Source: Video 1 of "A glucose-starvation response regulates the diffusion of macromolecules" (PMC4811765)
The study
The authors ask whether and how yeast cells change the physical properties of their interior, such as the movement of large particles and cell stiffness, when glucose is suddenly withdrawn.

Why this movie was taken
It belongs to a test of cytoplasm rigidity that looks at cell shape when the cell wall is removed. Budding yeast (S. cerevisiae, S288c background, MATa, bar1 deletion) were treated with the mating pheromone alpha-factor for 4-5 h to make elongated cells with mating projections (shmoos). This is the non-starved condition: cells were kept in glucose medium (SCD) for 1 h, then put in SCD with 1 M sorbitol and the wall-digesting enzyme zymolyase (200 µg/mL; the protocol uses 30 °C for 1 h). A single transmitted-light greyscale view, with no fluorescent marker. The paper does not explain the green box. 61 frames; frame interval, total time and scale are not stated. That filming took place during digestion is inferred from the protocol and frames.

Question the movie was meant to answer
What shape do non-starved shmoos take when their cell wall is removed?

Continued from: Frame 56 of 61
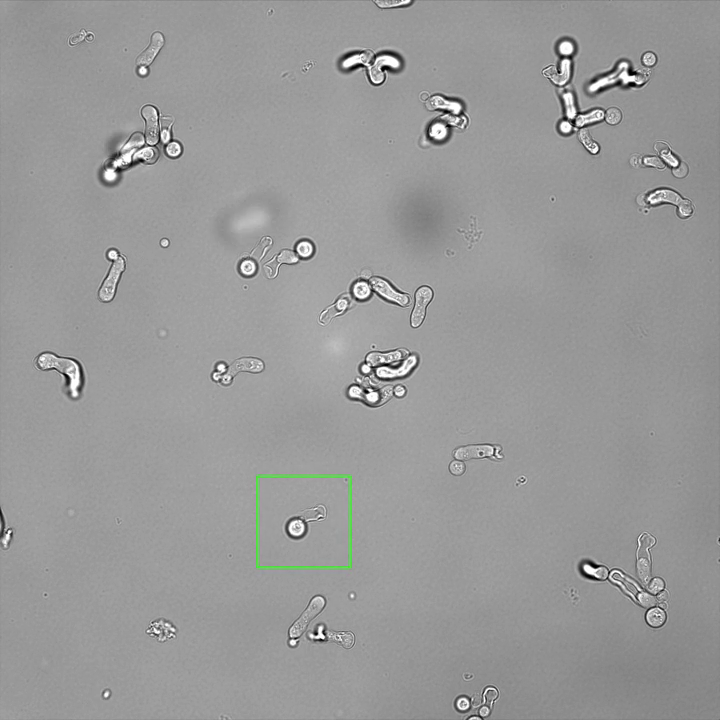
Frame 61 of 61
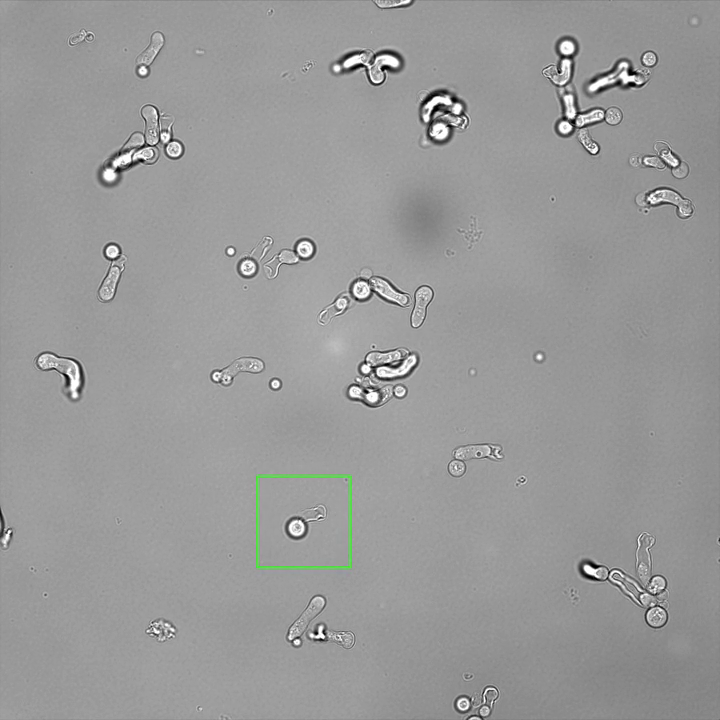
The last frames show extruded cytoplasm still growing, detaching and staying round. The far-left shmoo's new bleb swells into a large sphere, with a step midway, and its parent now has a clear, ragged stretch of casing beside the opening. More contents probably flowed out before the remainder drew back from the opening. Its earlier fragment drifts toward the drained pair and is still spherical. The shmoo above and left of the box also loses a small end sphere, which moves along its parent and away without collapsing, as expected if the membrane resealed.

A bright body appears at the defocused top group and persists, probably another bleb. The neighbouring group looks different mainly because a drifting cell landed on it.

The boxed sphere no longer grows measurably, and the last speck of contents inside its casing has gone. That shmoo has probably left its wall entirely, ending as one sphere beside an empty elongated shell. So cytoplasm from non-starved shmoos rounds up where it leaves the wall, which fits deformable contents under membrane tension, while remaining wall keeps the elongated form. Several shmoos never fully emerge, and this movie alone cannot show what glucose contributes.

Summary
Pheromone made these yeast elongated, and the cell wall held that form against turgor. At frame 1 nearly every shmoo is smooth and long, though one at the bottom edge already bears a tiny bead. From about frames 4-8, zymolyase probably opens local gaps, mostly at cell ends, and cytoplasm emerges as round blebs. The boxed shmoo blebs at frame 10 and leaves a clear cap by about frame 16. Its sphere then grows steadily, doubling in diameter between frames 11 and 61, while the contents inside shrink to a speck by frame 53 and are gone by 61. The shmoo near the centre, the bent shmoo above it and the lower-right pair follow, with contents leaving the far end as the sphere outside grows (frames 18-61). Some of this flow comes in jumps, as in the centre at frame 18 and the bent shmoo at frame 45. Residual pressure and membrane tension probably drive it. Some extrusions pinch off and stay round (frames 50-61). Emptied casings stay elongated to the end, so remaining wall carries the shmoo form. Wall failure is uneven: the far-left shmoo blebs only from about frame 37, and a few look intact at frame 61.

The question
Cytoplasm of non-starved shmoos becomes round where it leaves the wall. The boxed cell gives the fullest answer: by frame 61 it is one sphere beside an apparently empty shmoo-shaped casing. The shmoo near the centre (frames 18-39) and the long lower-right shmoo (frames 43-61) agree, and no clearly wall-free body keeps a shmoo shape. This fits deformable, fluid-like contents. Three limits remain. The wall opens locally, so contents pass through a gap instead of the whole cell being bared at once; several shmoos stay within their walls; and this movie alone cannot show that glucose keeps the interior deformable. In the study's starved companion movie, contents also pull back from the casing but mostly stay elongated. A few small spheres form there too, so whole-cell rounding is a better test than small blebs.

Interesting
1. The wall opens mostly at cell ends. Newer wall at the projection may be easier to digest, or end curvature may matter. In other shmoos, the wall around the projection is softer but its very tip is stiffer [PMC5043577], so newness alone may not predict the weak point. The location is clear, but which end is the projection is not. Label old wall before pheromone treatment and map the openings.

2. Extruded cytoplasm can detach and stay round, and the far-left shmoo blebs again at the same end (frames 50-61). This suggests membrane reseals after pinching off. I am moderately sure, because focus changes and drifting cells confuse identity. Film a membrane marker with a cytosolic fluorescent protein and an impermeant dye, and use a nuclear marker to see which pieces inherit the nucleus.

3. Some shmoos drain completely, while the one below the box keeps only a small end sphere from its arrival at about frame 17 to frame 61. A narrow gap, low pressure, an early pinch-off or a large organelle could block flow. The difference is clear but its cause is a guess. Image vacuole and nucleus, and vary sorbitol and enzyme dose.

